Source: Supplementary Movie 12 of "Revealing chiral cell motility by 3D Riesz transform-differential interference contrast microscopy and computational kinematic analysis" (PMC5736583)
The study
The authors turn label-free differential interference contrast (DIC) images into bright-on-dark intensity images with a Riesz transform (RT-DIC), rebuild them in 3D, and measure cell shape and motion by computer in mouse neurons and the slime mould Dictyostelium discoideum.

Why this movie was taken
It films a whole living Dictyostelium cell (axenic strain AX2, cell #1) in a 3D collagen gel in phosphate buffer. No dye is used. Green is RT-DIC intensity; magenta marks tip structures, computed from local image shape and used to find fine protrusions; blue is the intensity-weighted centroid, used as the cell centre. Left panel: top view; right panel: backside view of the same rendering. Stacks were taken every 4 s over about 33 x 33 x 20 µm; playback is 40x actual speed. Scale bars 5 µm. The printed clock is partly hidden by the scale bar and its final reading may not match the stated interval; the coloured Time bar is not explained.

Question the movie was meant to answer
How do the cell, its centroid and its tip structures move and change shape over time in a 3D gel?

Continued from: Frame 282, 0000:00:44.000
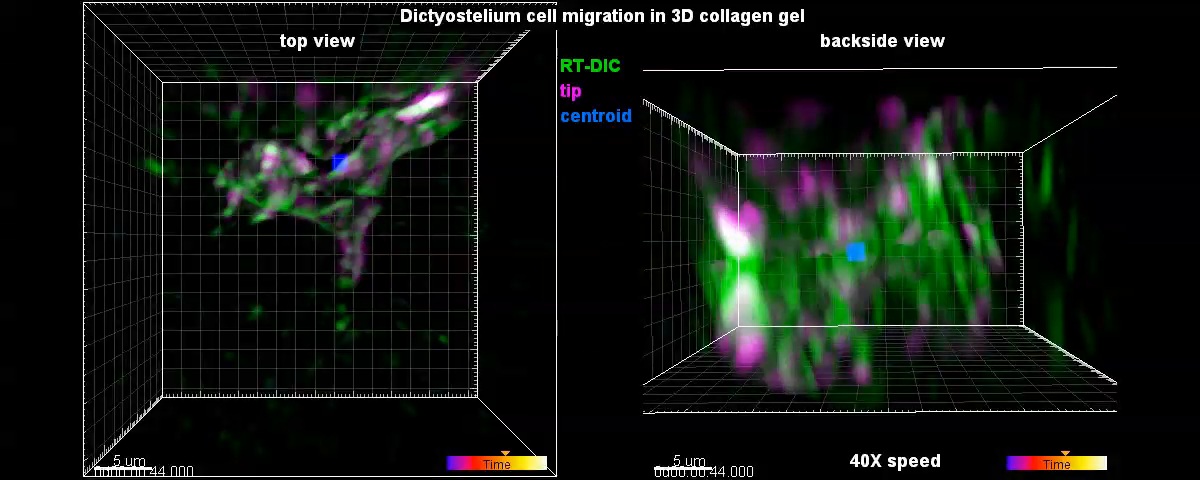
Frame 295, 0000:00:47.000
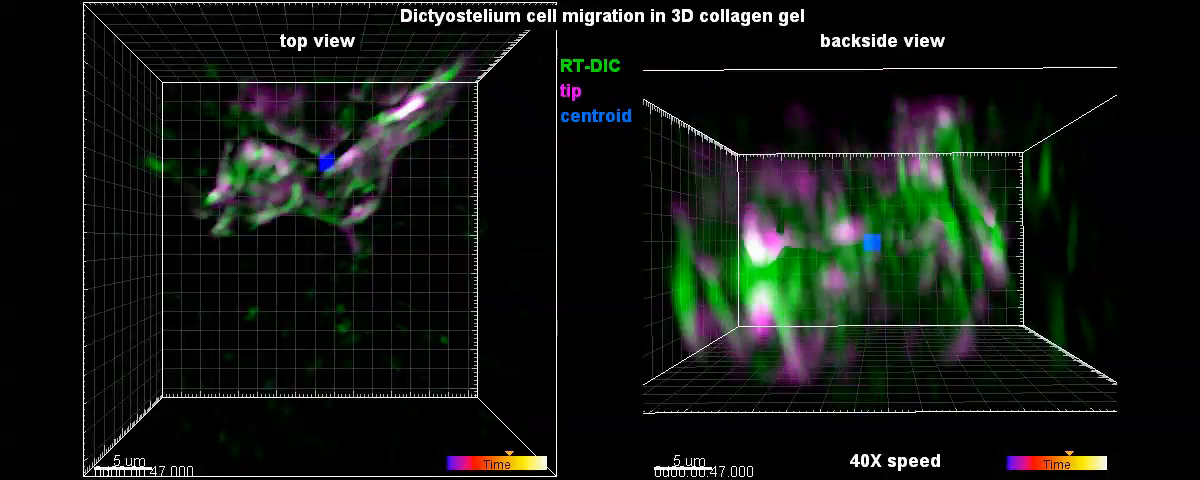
The amoeba finally releases its rear, so stretch is turning into migration. Over three stacks, about 12 s, the tail thins, loses about 3 µm from its far end, and leaves a short, tip-positive stalk, while a compact loop thickens at its base, suggesting that contents were pulled in and not merely dimmed. The gel shows the release too: a speck beside the tail, earlier drawn about 1 µm toward it, springs back by roughly 0.5 µm. The rear was therefore probably holding the matrix and has let go. Myosin II contraction probably supplies the pull.

At the same time the lobe narrows into a tapered extension, and from behind, new columns appear outside the old edge. Its faint outer limit advances by only about 0.5 µm, so this is mostly a filling and sharpening of a front that was already out there. Cytoplasm driven forward by the contracting rear could do this, as could actin assembly. The bright streak slips about 2 µm back, so it is not the leading edge; it could be a fold or a collagen contact.

The sideways arm also gains about 1 µm and builds up in depth. The centroid moves 1-1.5 µm toward it and rises toward the upper face of the volume. The two fronts still compete across a sharpened dark cleft.

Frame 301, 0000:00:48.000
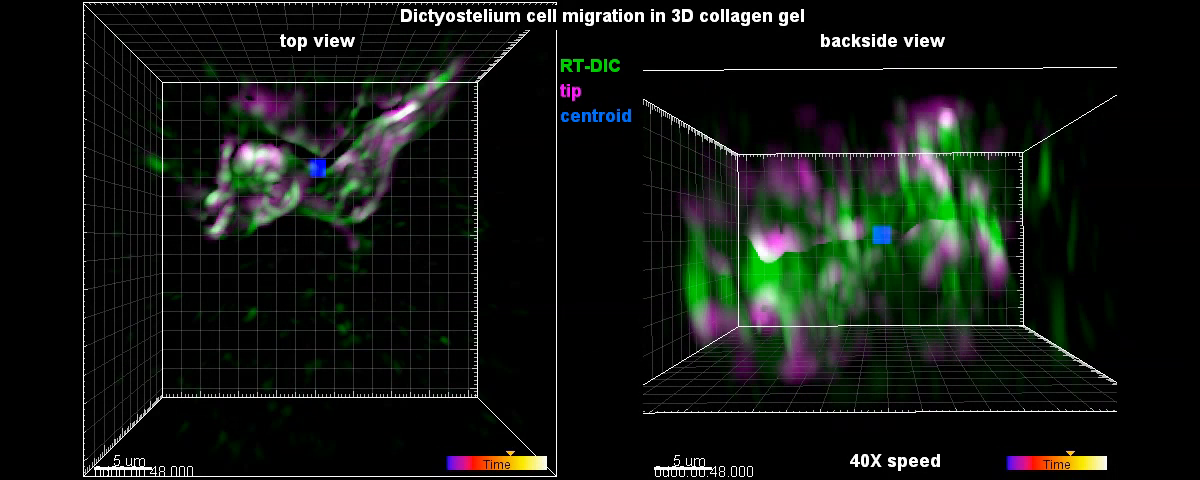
The amoeba shifts its balance from the lobe to the sideways arm in one step, even though the lobe is still fully extended. The arm's outer edge hardly advances, but its interior gathers into a rounded, tip-rich cluster about 4-5 µm wide, its broken rim becomes more continuous, and from behind its column gains tip signal. Cytoplasm and vesicles are probably flowing into this arm. A curling ruffle or macropinocytic cup could also make the round shape, but no closure is visible.

The lobe stays extended, perhaps 0.5 µm shorter, while its streak dims and, from behind, its lower tip-positive cap weakens. A collagen contact may be loosening there, or a fold flattening.

The rear keeps a short, thin, tip-positive stalk about 2 µm long below a compact base. The release holds, with no regrowth of the tail, but the stalk may be a retraction fibre still attached to collagen. The centroid moves about 1 µm toward the arm and slightly rearward; because it is intensity-weighted, the arm's brightening may account for some of this.

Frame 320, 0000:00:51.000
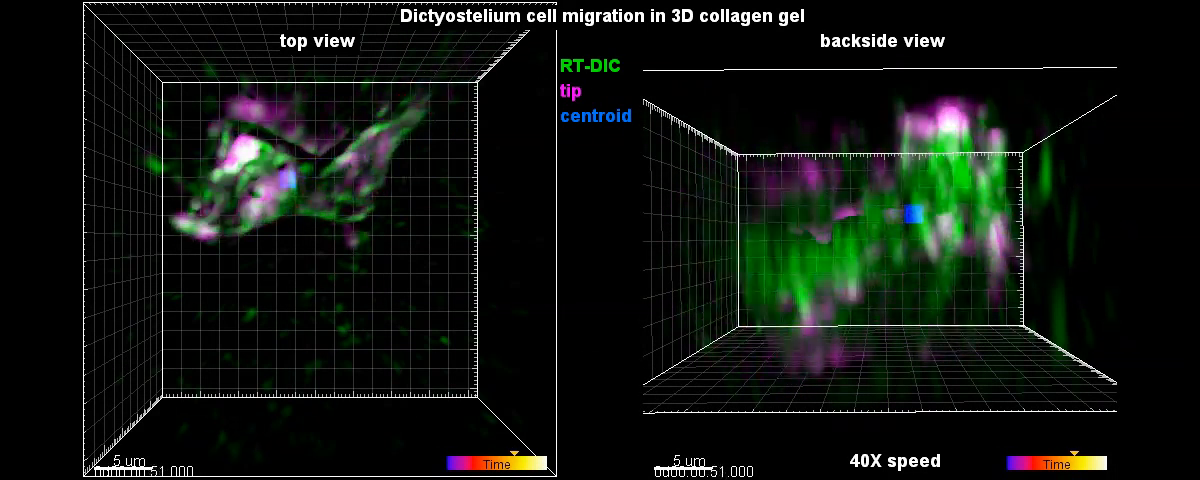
The amoeba is abandoning its former front: the lobe draws back as the sideways arm advances, so the arm is becoming the leading edge. The lobe's bright streak fades first, then its tip retreats by roughly 4 µm. From behind, its outermost columns disappear and the tip-rich cap dims. This order fits a loosened collagen contact followed by cortical contraction, probably by myosin II, though neither is labelled.

The arm meanwhile pushes out a blunt, tip-rich foot about 3 µm long, and its round cluster opens into an angular, fan-like front. That weakens the macropinocytic-cup idea and favours an actin-driven pseudopod spreading. Its column from behind also becomes denser and more tip-rich at the top.

The centroid moves about 3 µm into the arm's base and shifts in depth. Unlike the last step, the outline moves with it, so this is real mass transfer, not just brightening. The lobe's early win was therefore temporary; it now behaves like a rear.

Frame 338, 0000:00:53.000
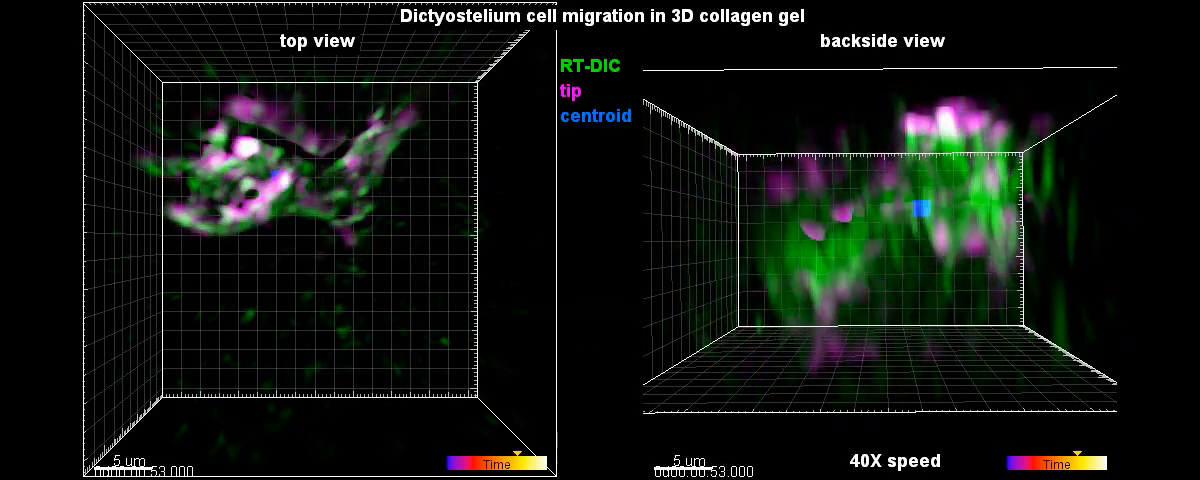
The amoeba keeps reversing its polarity: the old lobe is being pulled in as a rear while the arm consolidates as the front. The lobe's tip retreats steadily by about 1.5 µm over roughly 8 s and becomes blunter. From behind, its outer columns fade inward, so it loses volume as well as length, probably through myosin II contraction, which in other work gathers in retracting pseudopods (PMC8666840).

The arm gains only about 0.5 µm, but its angular foot rounds into a continuous curved edge. From behind, its upper tip-rich cap widens while its lower columns shorten, so the front is moving up in depth. The cap now reaches the top of the imaged volume, so any part of the front above that would be missed.

A dark hole about 1 µm wide opens inside the arm, and a thick tip-positive rim then forms around it. It could be a filling contractile vacuole, or a macropinocytic cup or vesicle, which I discounted too soon; fluid uptake was not visible. The centroid moves about 1 µm further toward the arm, so mass transfer continues, more slowly than before.

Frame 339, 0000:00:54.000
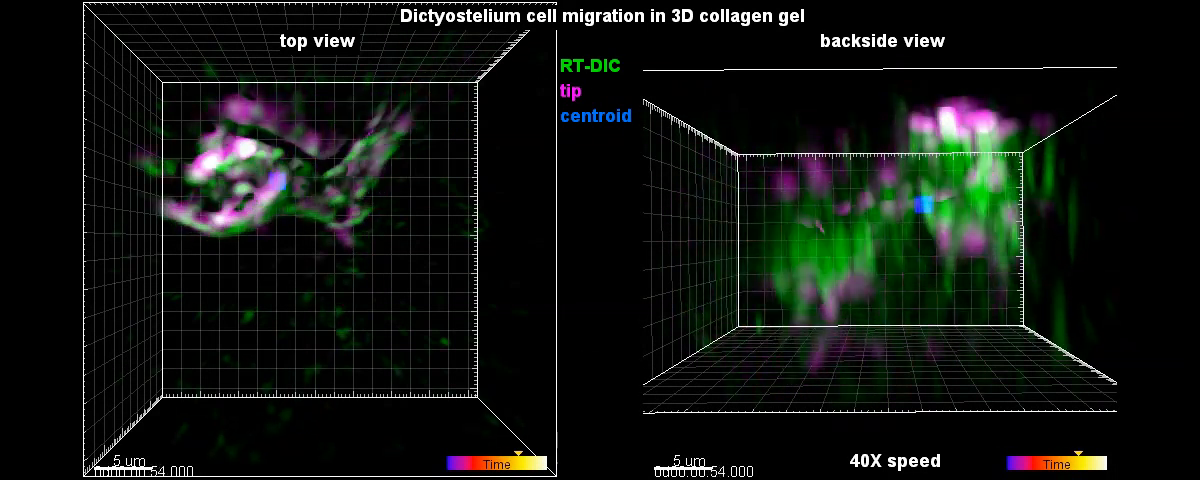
The amoeba reshapes its new front into a ring of ridges instead of pushing it further out. In the arm, the tip-rich cluster and the thick rim around the small hole rearrange into two curved ridges enclosing a darker, still granular interior roughly 4-5 µm across, with a gap on the outer side. From behind, the arm's tip-rich cap extends outward and a neighbouring column brightens, so the rim is also building in depth.

This C-shape revives the macropinocytic-cup idea: AX2 cells make cups of this size, with actin-rich rims around a PI3K-marked patch. A ruffled pseudopod edge around smoother cytoplasm would look similar, and neither closure nor fluid uptake is visible. The small hole has lost its sharp outline, so a filling contractile vacuole now seems less likely.

The old lobe thins into strands and loses some tip signal from behind, but its tip retreats only about 0.5 µm. The centroid shifts less than 1 µm, so this step is mostly local remodelling, with little mass transfer.

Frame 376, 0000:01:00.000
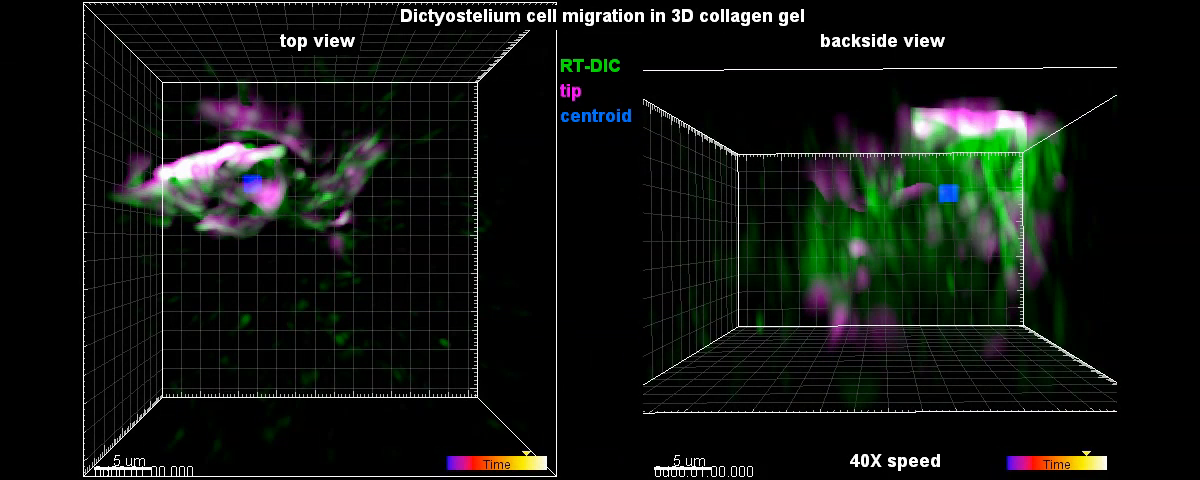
The amoeba resumes travelling with the arm as its front, and the old lobe follows as the rear. The arm's ring stretches along the direction of advance: its gap draws into a tapered point that extends about 3 µm, mostly within the first stack or two, its dark interior fills with granular texture, and one side becomes a continuous tip-rich ridge roughly 10 µm long while the opposite side breaks up. No round vesicle is left behind, which favours a ruffled pseudopod unfolding, probably through actin assembly. A macropinocytic cup that failed stays possible, since in other work cups live 30-130 s and some fade without closing (PMC7614961).

From behind, the separate caps fuse into one broad band with a flat edge. That edge lies at the top of the imaged volume, so the front is cut off there and its real upper shape is hidden.

The lobe's tip retreats about 3.5 µm and its rear columns move inward, consistent with myosin II contraction. Specks in the gel on the side the cell is leaving shift about 0.5 µm away from it, as if the matrix were relaxing as the lobe lets go. The centroid moves about 2 µm into the arm and about 1 µm upward in depth. With front and rear shifting together, this is migration, not just stretching.

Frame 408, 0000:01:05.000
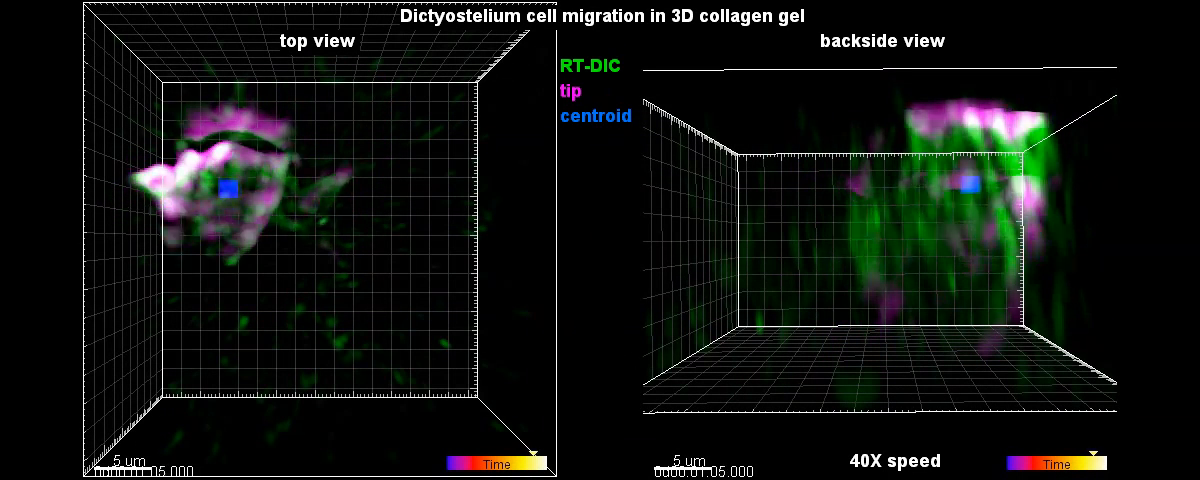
The amoeba is gathering itself into a compact body: the old lobe is nearly all pulled in while the arm rounds up. The lobe's tip retreats about 3-4 µm in roughly 20 s and thins to a sparse strand. From behind, the rear columns move inward by 3-4 µm and the deep tip-positive spots fade, so the rear loses volume as well as length, probably through myosin II contraction.

The front's tapered point also pulls back by 1-2 µm into a bright, blunt knob, so I was too quick to treat it as a sustained advance. The body instead widens sideways by about 3 µm, and a tip-rich column builds late on the leading side from behind, suggesting that actin assembly has been redirected. Cytoplasm squeezed from the rear could also widen it.

The dark cleft between the two former fronts becomes a smooth curve, separating the body from an arc of tip-rich material beyond it. The arc may be a fold or a collagen-guided sheet, but it also appears to lie at the upper limit of the imaged volume, which truncates it and the band seen from behind. The centroid moves about 2 µm forward, so migration continues, now driven mainly by rear retraction.

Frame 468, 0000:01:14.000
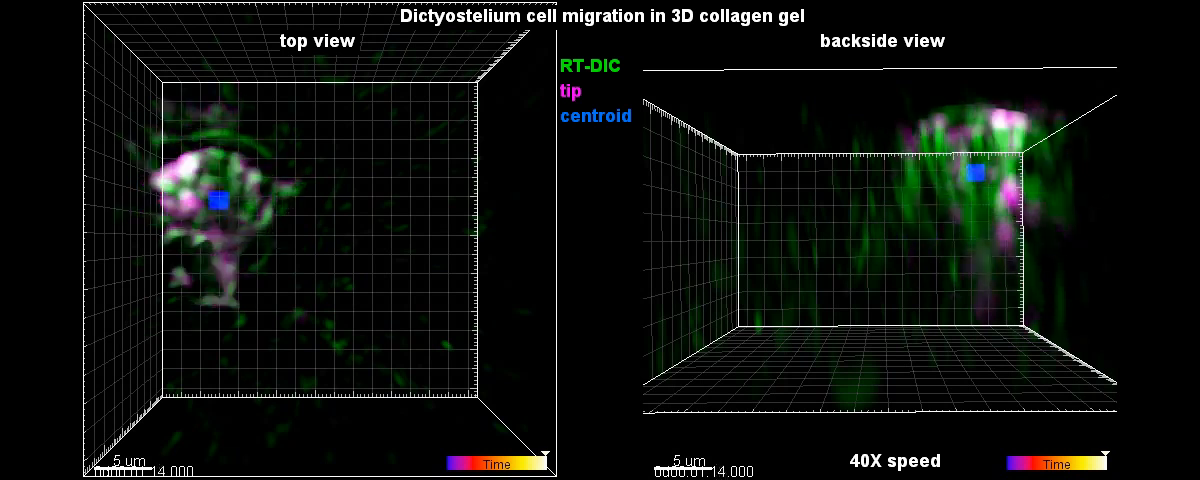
The amoeba has rounded into a compact body and is now choosing another direction. Its leading knob pulls back about 2 µm, and a spike beside it grows and retracts over roughly 20 s, giving way to several short finger-like projections along that edge that also shrink back. On the side opposite the smooth arc, a pointed corner of the body briefly looks detached, then reconnects as a stalk, which lengthens to about 4 µm beyond the old edge and ends in a flared foot. Actin assembly and collagen gripping probably formed it, though it could be a retraction strand held at its tip.

The old lobe shortens by another 4 µm or so and its columns from behind move inward, consistent with myosin II contraction. The arc loses tip signal and thins to a line, perhaps a collagen fibre the cell is leaving. From behind, the band narrows and breaks up but its top stays level with the limit of the imaged volume, so part of the cell is still out of view.

The centroid moves about 1 µm toward the stalk and about 1 µm further up in depth. My forward-migration reading therefore did not last; the cell keeps re-polarising.

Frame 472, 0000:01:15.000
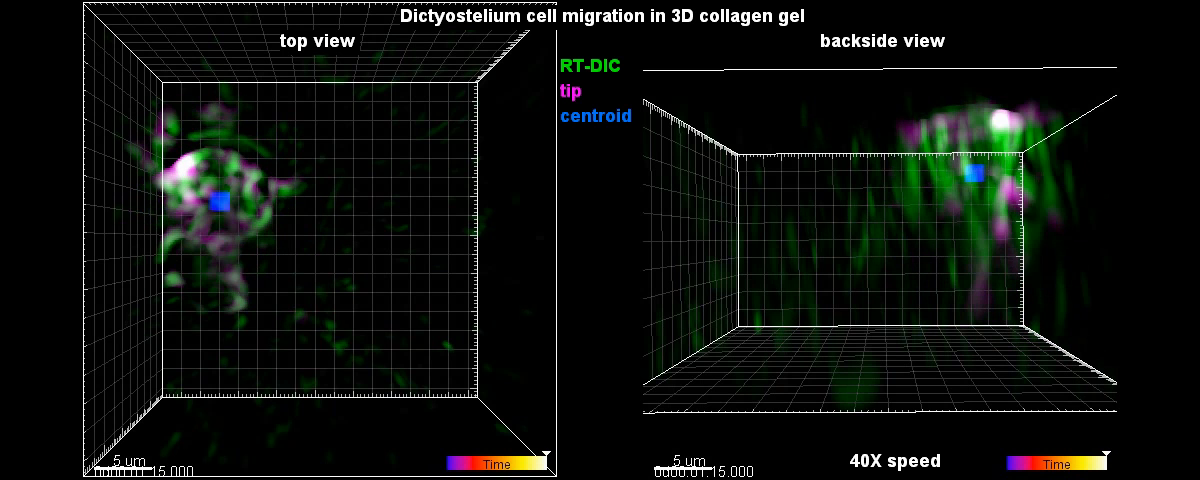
The amoeba is not committing to the new direction: its stalk keeps its length but loses substance. The flared foot shrinks from about 3.5 to 2 µm wide, the shaft dims, and tip signal at its base loosens into a small ring. A growing pseudopod should fill with cytoplasm, so a strand still held at its end, perhaps by collagen, now seems likelier, and I was too quick to read the stalk as a new front.

Beside it, a curved process lengthens by 1-2 µm, roughly parallel to the stalk, possibly a fresh actin-driven protrusion. In the old leading knob, the lower tip-rich patch fades while the upper one stays bright, and from behind this signal condenses into one compact spot as tip structures spread along the dome's far shoulder.

The old lobe's spur holds, and the centroid barely moves, so this is surface remodelling without travel, though material beyond the imaged volume would go uncounted.

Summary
A *Dictyostelium* amoeba moves through collagen by extending competing protrusions, gripping and pulling in whatever loses. In other work, branched actin pushes, myosin II contracts and the surrounding mesh supplies traction; none is labelled here. Times below are clock readings; each clock second is one stack, so at the stated interval it is 4 s and the movie covers about 5 min.

At 0 s the cell is compact. By 7 s it extends arms on opposite sides, and by 13 s one lobe dominates, stretching the cell while its rear holds. By 23 s a stub on the concave flank regrows as a rival arm, and both fronts persist through the taut, three-cornered stage (33–41 s), while gel near the arm is drawn toward the cell. The rear releases at 44–47 s, but by 51–53 s the lobe retracts and the arm becomes the front. The old lobe is then drawn in, and by 65–74 s the cell rounds up. A stalk appears by 74 s but loses substance at 75 s, so no new direction is established. Polarity here is provisional: shape changes first, and whole-cell travel follows when held ends let go.

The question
The movie answers the question partly. Shape cycles from compact (0 s) to branched (23 s), three-cornered (41 s), reversed (53 s) and rounded (75 s). The centroid first shifts within a stretched cell, then travels with the body after rear release. Corrected for perspective, it ends about 10 µm sideways from its start after a lateral path of about 20 µm, some 4 µm/min on average, with a peak of 11–13 µm/min just after release (47–52 s). It also rises about 7 µm in depth, nearly all after 41 s. Tip structures gather on some protrusions, including the growing arm, but also mark internal texture and the ends of depth-blurred columns, so tip signal alone does not predict direction. From the mid-50s the cell meets the top of the imaged volume and is cut off there, so late shape and depth are incomplete.

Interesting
First, a nearly erased arm regrew (14–23 s) and later became the front. Its base may have kept actin regulators or a collagen contact. I am confident of the sequence, not the cause. Imaging LimE and PI3K-product reporters with collagen reflection would test this, as would myosin II-null cells.

Second, dark spaces appeared and vanished: a tail ring (about 36–41 s, lost within one stack), and a hole followed by a C-shaped ridge in the arm (53–54 s). The ring's life of about 25 s fits a contractile vacuole (PMC7262877), and the ridge could be a macropinocytic cup that failed, or a ruffle. Confidence is low. Dajumin-GFP, fluid-phase dextran and changed osmolarity would separate these.

Third, the gel itself reports the cell's pull. Specks beyond the arm moved about 1.5–2 µm toward the cell by 44–48 s while distant ones stayed still; a speck beside the tail moved about 1 µm inward and sprang back as the rear let go. Inward traction is known on flat substrates (PMC8666840). I am confident of the movement, less of which contacts carry it. Beads or collagen reflection with a myosin II-null comparison would decide.

